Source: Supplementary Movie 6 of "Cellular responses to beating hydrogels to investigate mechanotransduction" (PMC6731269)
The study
The authors make a soft, patterned, thermoresponsive hydrogel film containing gold nanorods. Pulses of near-infrared laser light heat it locally, so that it shrinks and re-swells repeatedly ("beats"). They grow L929 mouse fibroblasts on it and test how the cells respond to this cyclic mechanical stimulation.

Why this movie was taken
It is the representative time-lapse of living cells on an actuating gel. Single brightfield panel, no fluorescent markers. The gel is 60/40 NIPAM/NEAM, coated with fibronectin, with parallel ridges separated by valleys (both 25 µm wide on the mould); these are the vertical bands in the frames. Which bands are ridges is not labelled. Stated laser settings: 340 mW, 1 Hz, 100 ms ON time. Cells were allowed to adhere for at least 12 h before actuation. The text calls it a 12 h video, but the printed clock runs from 0 to 910 min (about 15 h); many of the file's frames are duplicates, so new images come roughly every 2 min. Scale bar 100 µm.

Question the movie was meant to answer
How do fibroblasts behave and move over many hours on a patterned gel that is being actuated?

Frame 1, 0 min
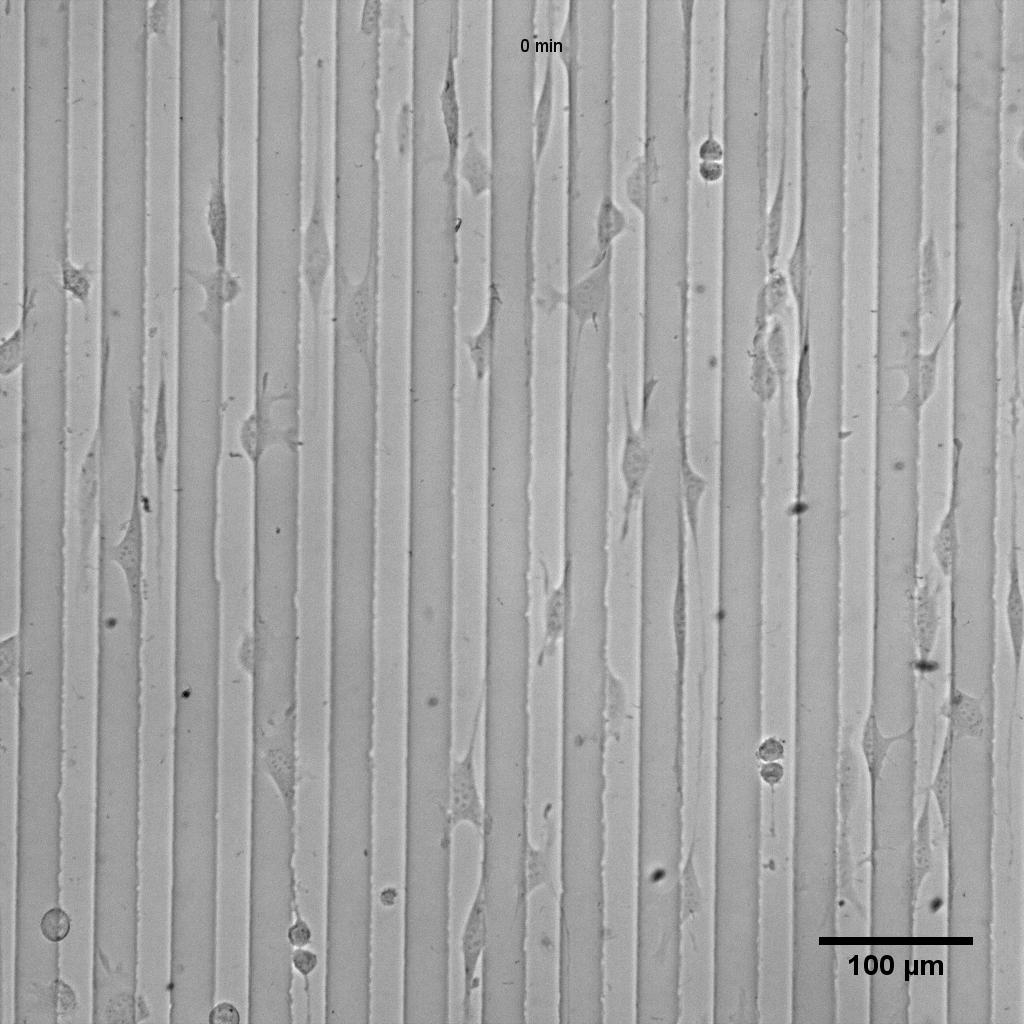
Fibroblasts normally crawl by gripping matrix through integrins, pulling on those grips with actomyosin, and reading how the substrate resists. Here L929 cells sit on fibronectin over a soft ridged gel. Its nanorods turn each near-infrared pulse into heat, so the polymer expels water, shrinks and then re-swells. The experiment asks whether cells stay attached, migrate and divide while their adhesions are tugged about once a second for hours. At one image every 2 minutes or so, single beats cannot be followed, only the cells' slower responses.

At the start the population is sparse, adherent and already polarised. Many cells are thin spindles lying along the bands, often against a ridge-valley border, as expected from contact guidance, in which topography steers adhesions and actin bundles. Guidance is incomplete: some broader cells send protrusions across a border, and a few cells cluster.

The population is also proliferating. Three pairs of rounded, touching cells are probably in or just past cytokinesis, each pair stacked along the grooves. Thin processes trail from them in the same direction, probably retraction fibres, which in other cells help orient the spindle. Two single round cells may be in mitosis or poorly attached. This alignment predates the filmed period, so it cannot yet be credited to beating.

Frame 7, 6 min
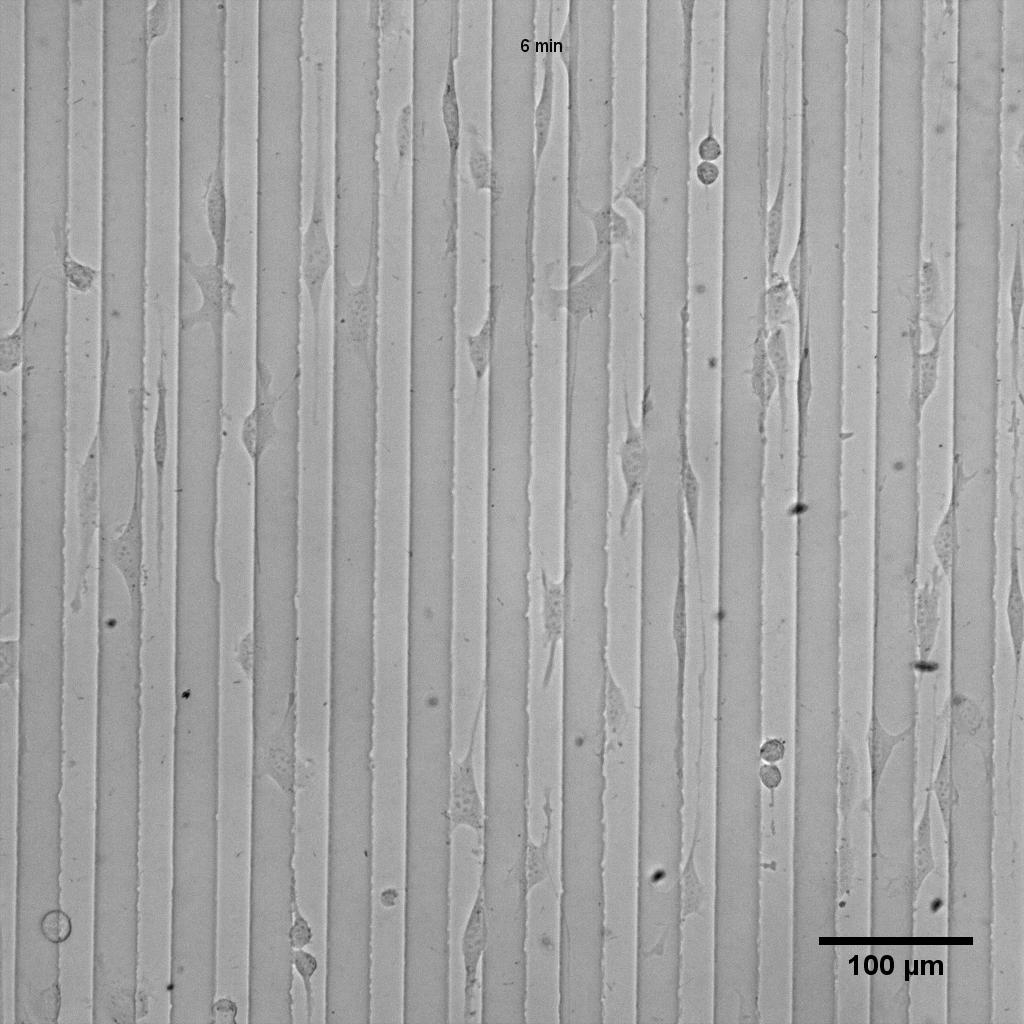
The fibroblasts are testing the gel with short-lived protrusions while most cell bodies stay nearly in place. One cell that had spread across the neighbouring band loses its broad arms within about 4 minutes, keeping a thin strand to the next border and an extension along its own. Two others also pull in sideways protrusions and become slimmer. Actin polymerisation probably pushes these arms out, and myosin retracts those with weak adhesions. The filter is not absolute: another cell broadens two arms across its band. Without a non-actuated comparison, beating cannot be credited.

The three doublets now support division more strongly. Their daughters move apart by a few micrometres along the grooves, and the lowest pair becomes teardrop-shaped, tapering into processes that run along the groove. This looks like late cytokinesis and early respreading, with the daughters still attached.

The two single round cells look mitotic rather than detached. The one cut by the bottom edge pinches across its middle between about 4 and 6 min, so it is probably cleaving along its groove. The other stays smooth and round, about 18 µm across, and the border it straddles shows through it, as expected for a transparent rounded cell. It has not yet divided and shows no obvious retraction fibres.

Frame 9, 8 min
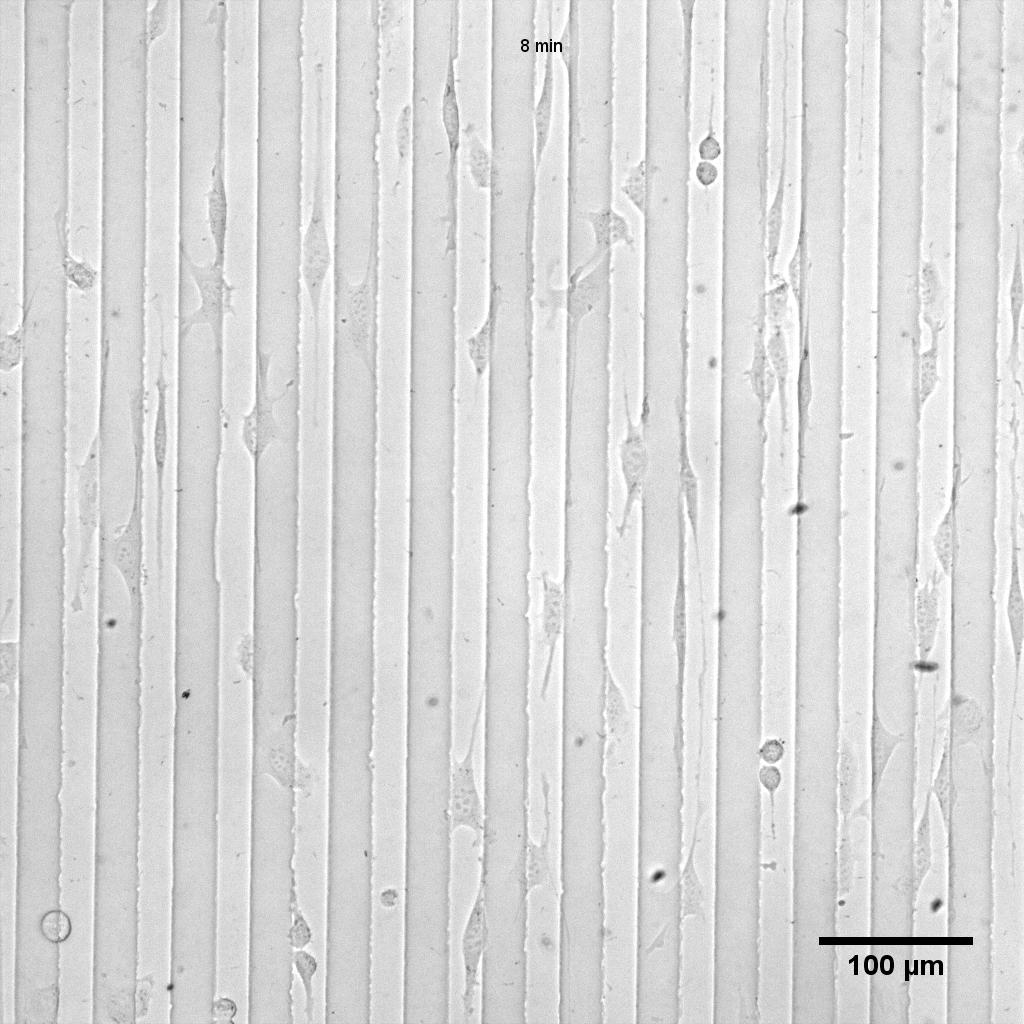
The fibroblasts keep remodelling their edges while their bodies hardly move, and the dividing pairs are only beginning to respread. In the lower-right doublet, the daughter facing down the groove starts to taper into the thin process beneath it, which now looks more continuous. Its sister stays round. In the upper doublet, the daughter facing up the groove is likewise drawn out slightly into its process while its sister is still round; the lowest pair is furthest along. Cortical tension is probably relaxing after mitosis, letting daughters refill retraction fibres still anchored to the fibronectin. In other cells daughters respread along such fibres and so recover their mother's footprint (PMC7614879), which could pass the mother's alignment to her daughters.

In the upper central cluster, one cell withdraws its process toward a neighbour and draws in against a border. Elsewhere two cells lose or shorten sideways arms, while a small new protrusion appears across a band at lower right. Turnover within 2 minutes suggests weak, immature adhesions. The field-wide brightening is illumination, not a cell response.

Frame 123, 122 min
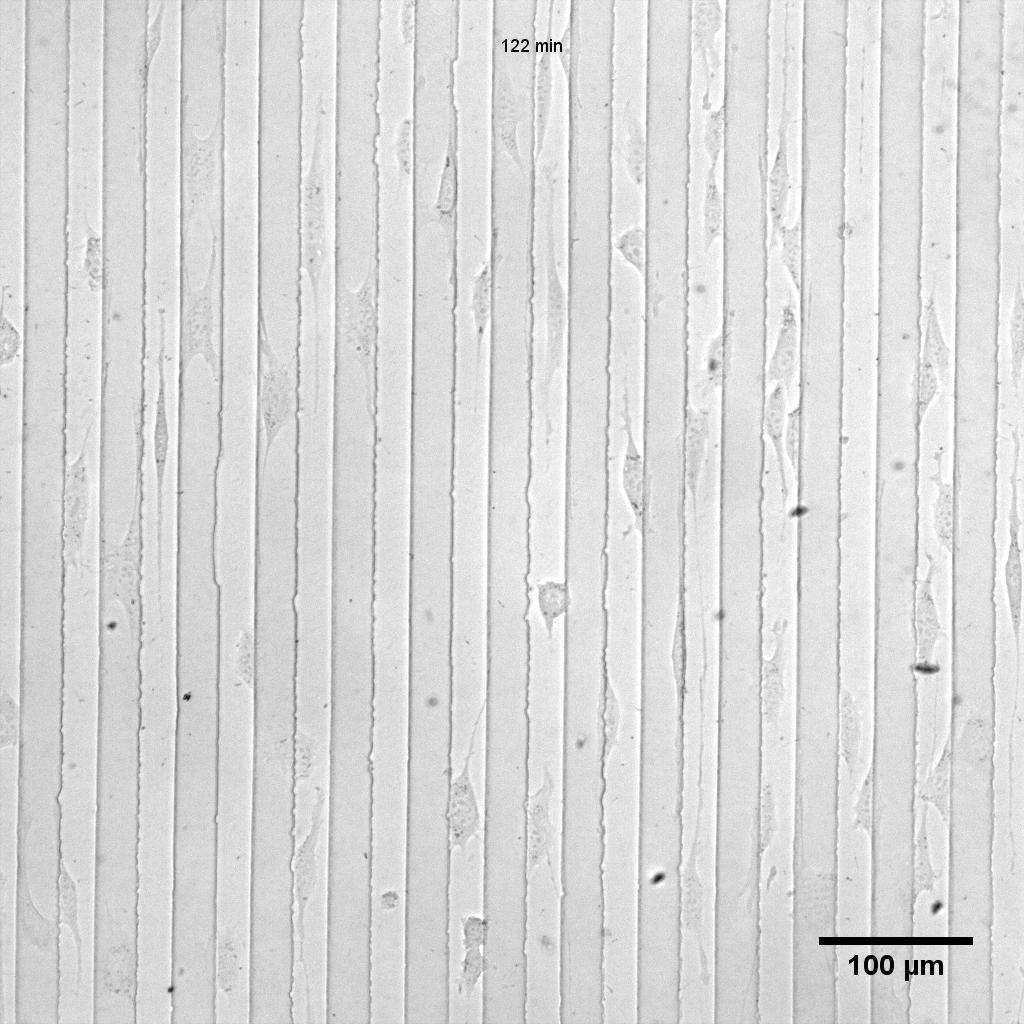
The fibroblasts are completing division and re-entering migration while the gel is actuated. The lowest doublet flattens first, by about 20 min, and its daughters lengthen along their band while still joined by a thin bridge. The upper doublet's two daughters respread one after the other, then both elongate along the same band. The lower-right daughters also flatten and lie about 85 µm apart along their groove. This supports inheritance of the mother's axis, probably through retraction fibres and groove guidance.

The round cell astride a border was mitotic too. It splits by 18 min into two cells stacked along the groove, and by an hour its daughters appear to respread on either side of the border. It showed no obvious retraction fibres, so something other than fibres may also orient division. The bottom-edge cell's visible daughter flattens by about 40 min.

New divisions also begin. A spindle cell near the lower centre rounds up after about an hour, is a doublet by 100 min, and one daughter is already flattening. A mid-field cell has retracted to a compact body with a short tail, possibly entering mitosis.

The sprawling cells of the upper cluster lose their bridge and settle within bands. Yet one cell leaves the right-hand cluster and crosses a whole band in roughly an hour, so borders bias migration without blocking it. Beating's contribution still needs a non-actuated control.

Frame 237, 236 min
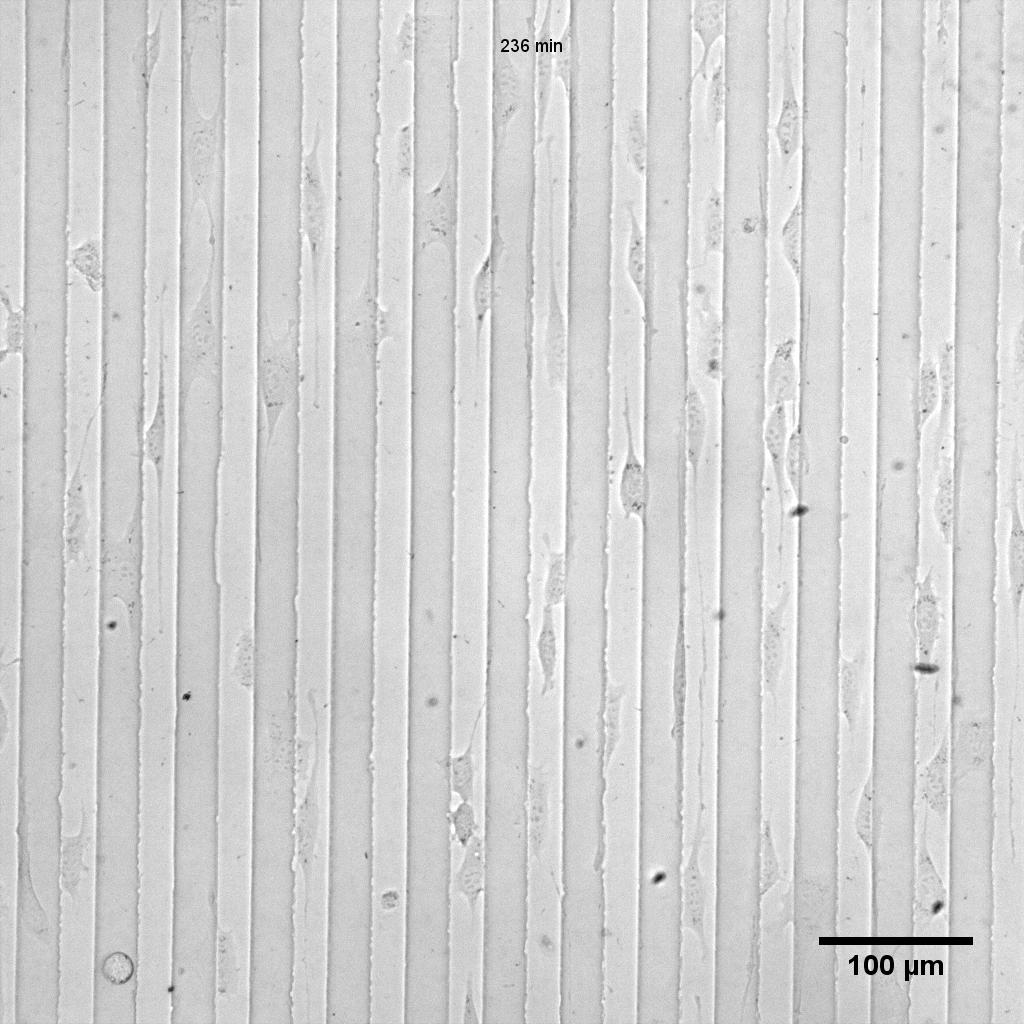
The fibroblasts keep cycling on the actuated gel, and mitotic cells stay attached even when their contact with it is smallest. The compact mid-field cell was indeed entering mitosis: it is fully round by 140 min, two cells along the groove by 170, and two flattening spindles by 216. The cell above the earlier lower-centre doublet follows: still spread at 160 min, round at 180, divided by 198. Its upper daughter has largely flattened by 236, while its sister lags.

Mitotic cells generally dismantle integrin adhesions (PMC9106588) and stiffen their actomyosin cortex. This second cell keeps a long process up the groove throughout, which probably anchors it and may help orient its division. A cell cut by the left edge also divides: it is round from about 140 min, two cells set obliquely to the groove by 180, and its visible daughters begin flattening after 200.

The earlier lower-centre doublet's daughters now appear about 90 µm apart along their band. A flat cell at lower left draws in from about 200–210 min and is fully round by 226, probably for mitosis. Beating evidently permits division; whether it alters its rate or axis remains untested here.

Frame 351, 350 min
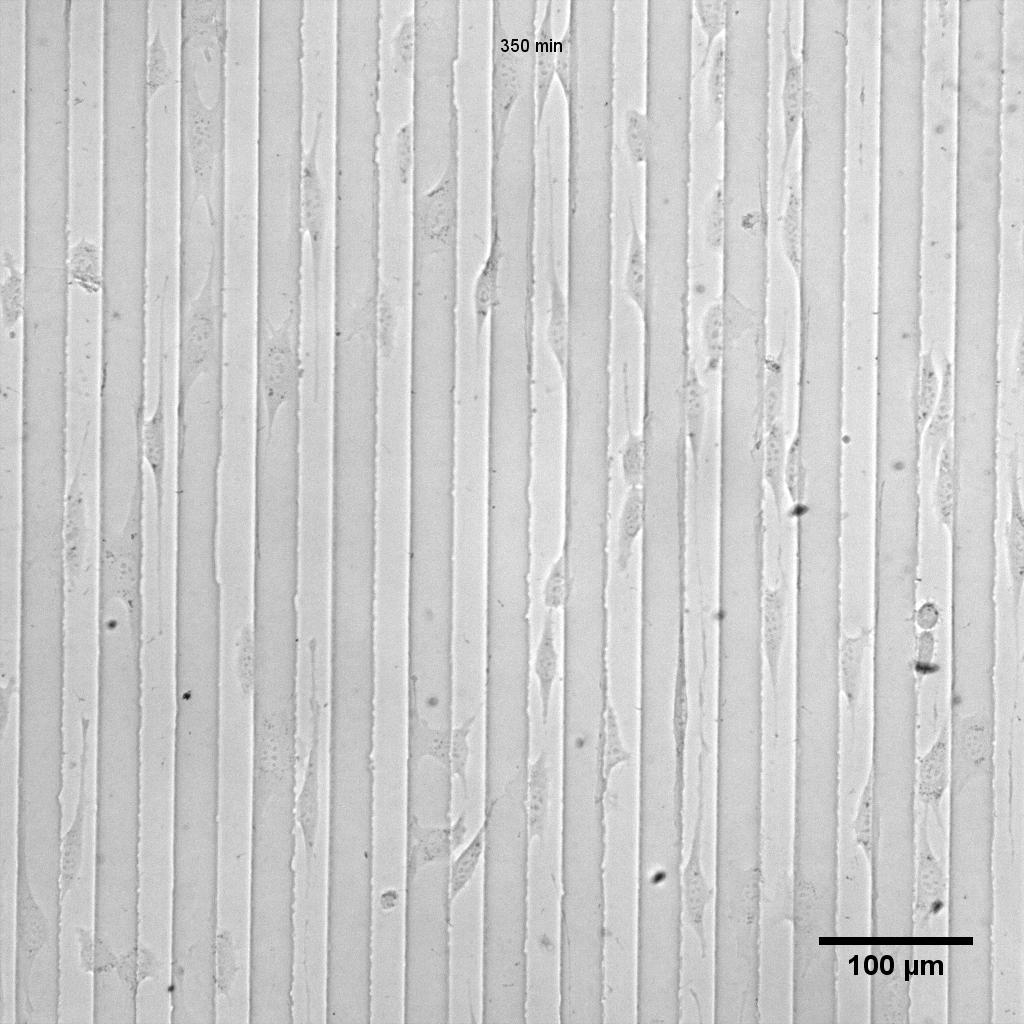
The fibroblasts complete three more divisions, and one breaks the alignment rule. The lower-left mitotic cell splits across the grooves by 256 min. Its daughters lie side by side, begin flattening by about 286, and then spread outward. By 350 each has pushed over the border on its own side, one onto each neighbouring band. This mother had been flat and broad, with no long process visible as she rounded, so she probably lacked a dominant anchor to orient her spindle. Groove-aligned division therefore looks like a bias.

The two slimmer mothers divide along their bands. The mid-field cell with a long upward process is round by about 270 min, shows a chromosome plate lying across the groove by 286, is a doublet by 300 and is flattening by 332. Its process persists through rounding, again suggesting an anchored retraction fibre. The right-hand cell rounds only around 292 but is cleaving by 312. Its upper daughter is still round at 350 while the lower elongates, so sisters regain adhesion unevenly.

In the lower-centre group, two cells spread into the neighbouring band and a third becomes an oblique spindle, so recently divided cells can leave their mother's track. The cell that earlier left the right-hand cluster pushes a broad lamella back over the same band from about 300 min, its nucleus still behind. Most other cells barely move.

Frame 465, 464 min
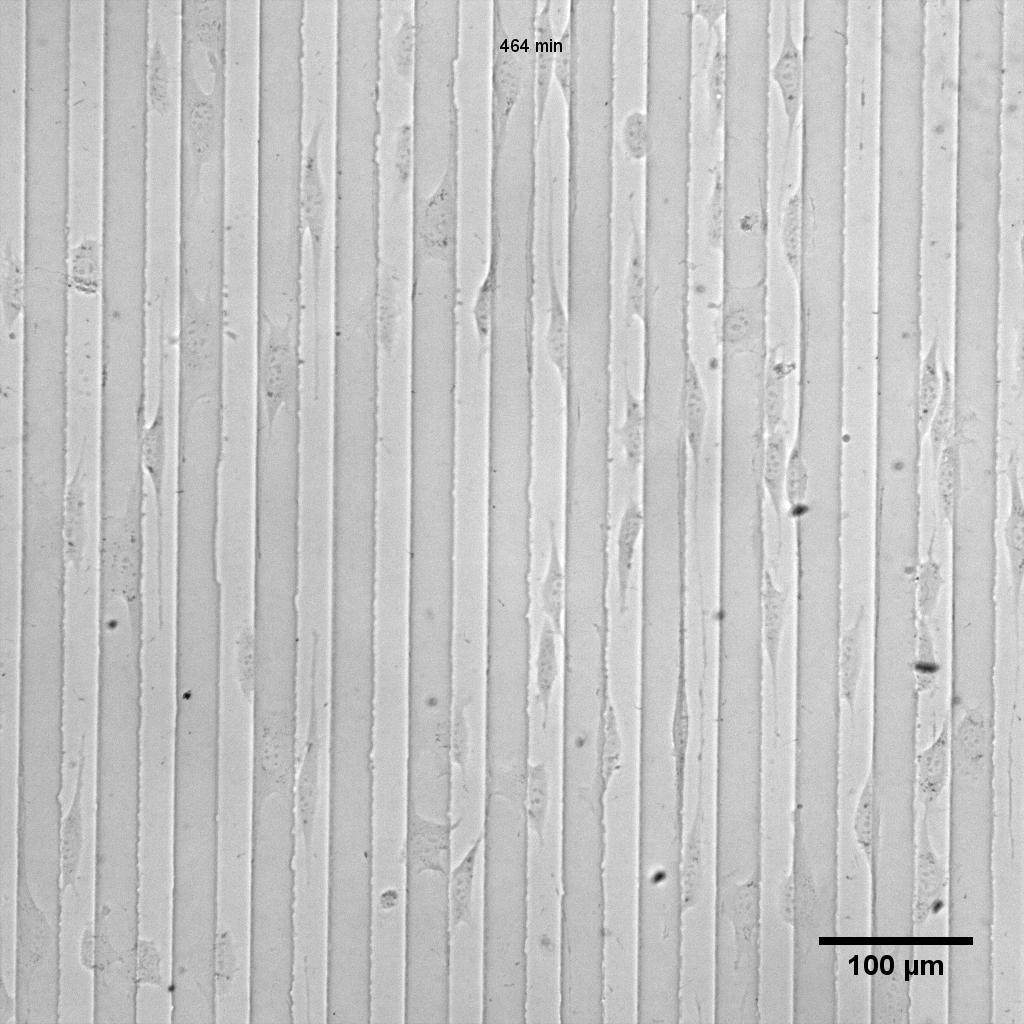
The fibroblasts shift from dividing to respreading and repositioning: no new rounding or doublet is evident. With this few cells, that lull could be chance. The last round daughter at right loses its spherical shape by about 360 min, then spreads within the band near its sister, probably as cortical tension drops and integrin adhesions re-form.

Two sisters in the band right of centre slide apart along it, from about 35 to 65 µm, and become slim spindles. The broad lower-left sisters instead separate across the grooves: the right one now lies mostly in the next band, while the left one still straddles its border with a tail in the mother's band. Division axis thus probably biases early dispersal as well.

A cell right of centre shows how a border is crossed. Its arms already spanned the neighbouring band at 350 min; the nucleus follows mainly after 388, ending inside that band. Probably the leading adhesions hold while myosin pulls the body forward. This is the cell that crossed the same band the other way in the first two hours, so one cell can change tracks repeatedly. The oblique lower-centre spindle, by contrast, withdraws its crossing process and realigns. Most other cells stay put, still attached to the gel.

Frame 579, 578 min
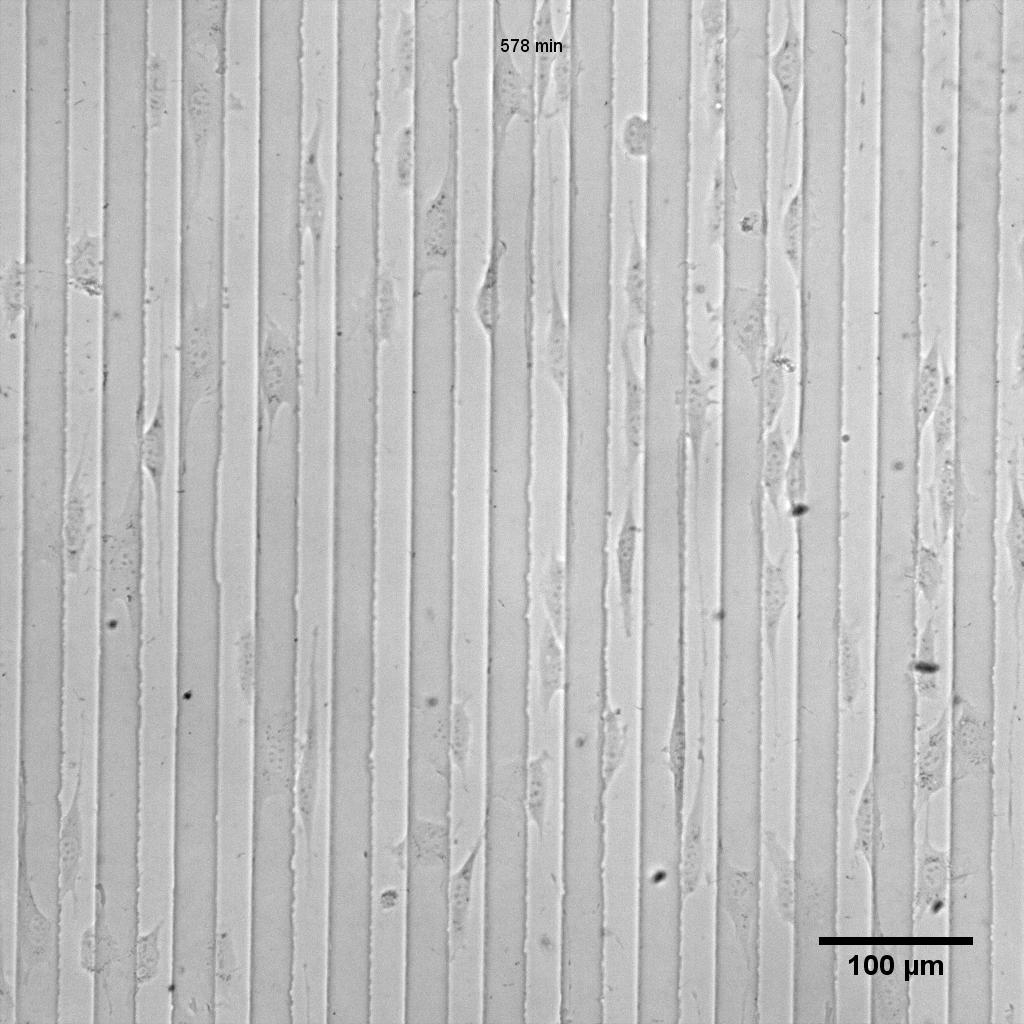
The fibroblasts mostly reposition along the grooves, but one more cell divides. A cell cut off by the top edge rounds up around 502 min, with a thin process running down the groove. By 520–526 dark bars of chromosomes lie across the groove, and from 528–530 a smaller round cell sits in their place; it flattens from about 555 to 578. The upper sister is outside the field, yet this fits a division along the groove, with the process again persisting throughout. A compact, granular cell in the upper part of the field stays rounded throughout, longer than the earlier mitoses, so it is more likely just poorly spread.

The cell that had crossed a border right of centre stays broad, its nucleus now nearer the far side of the new band, and sends a tapered tail down the groove. It is probably rebuilding some adhesions along that axis, though it still spans the band. The separating sisters nearby go on gliding apart, from about 65 to 95 µm.

A cell in the right-hand column repeatedly extends and withdraws side processes while its body hardly moves, suggesting that most lateral adhesions fail to mature. The cells remain attached, but guidance alone could explain their alignment.

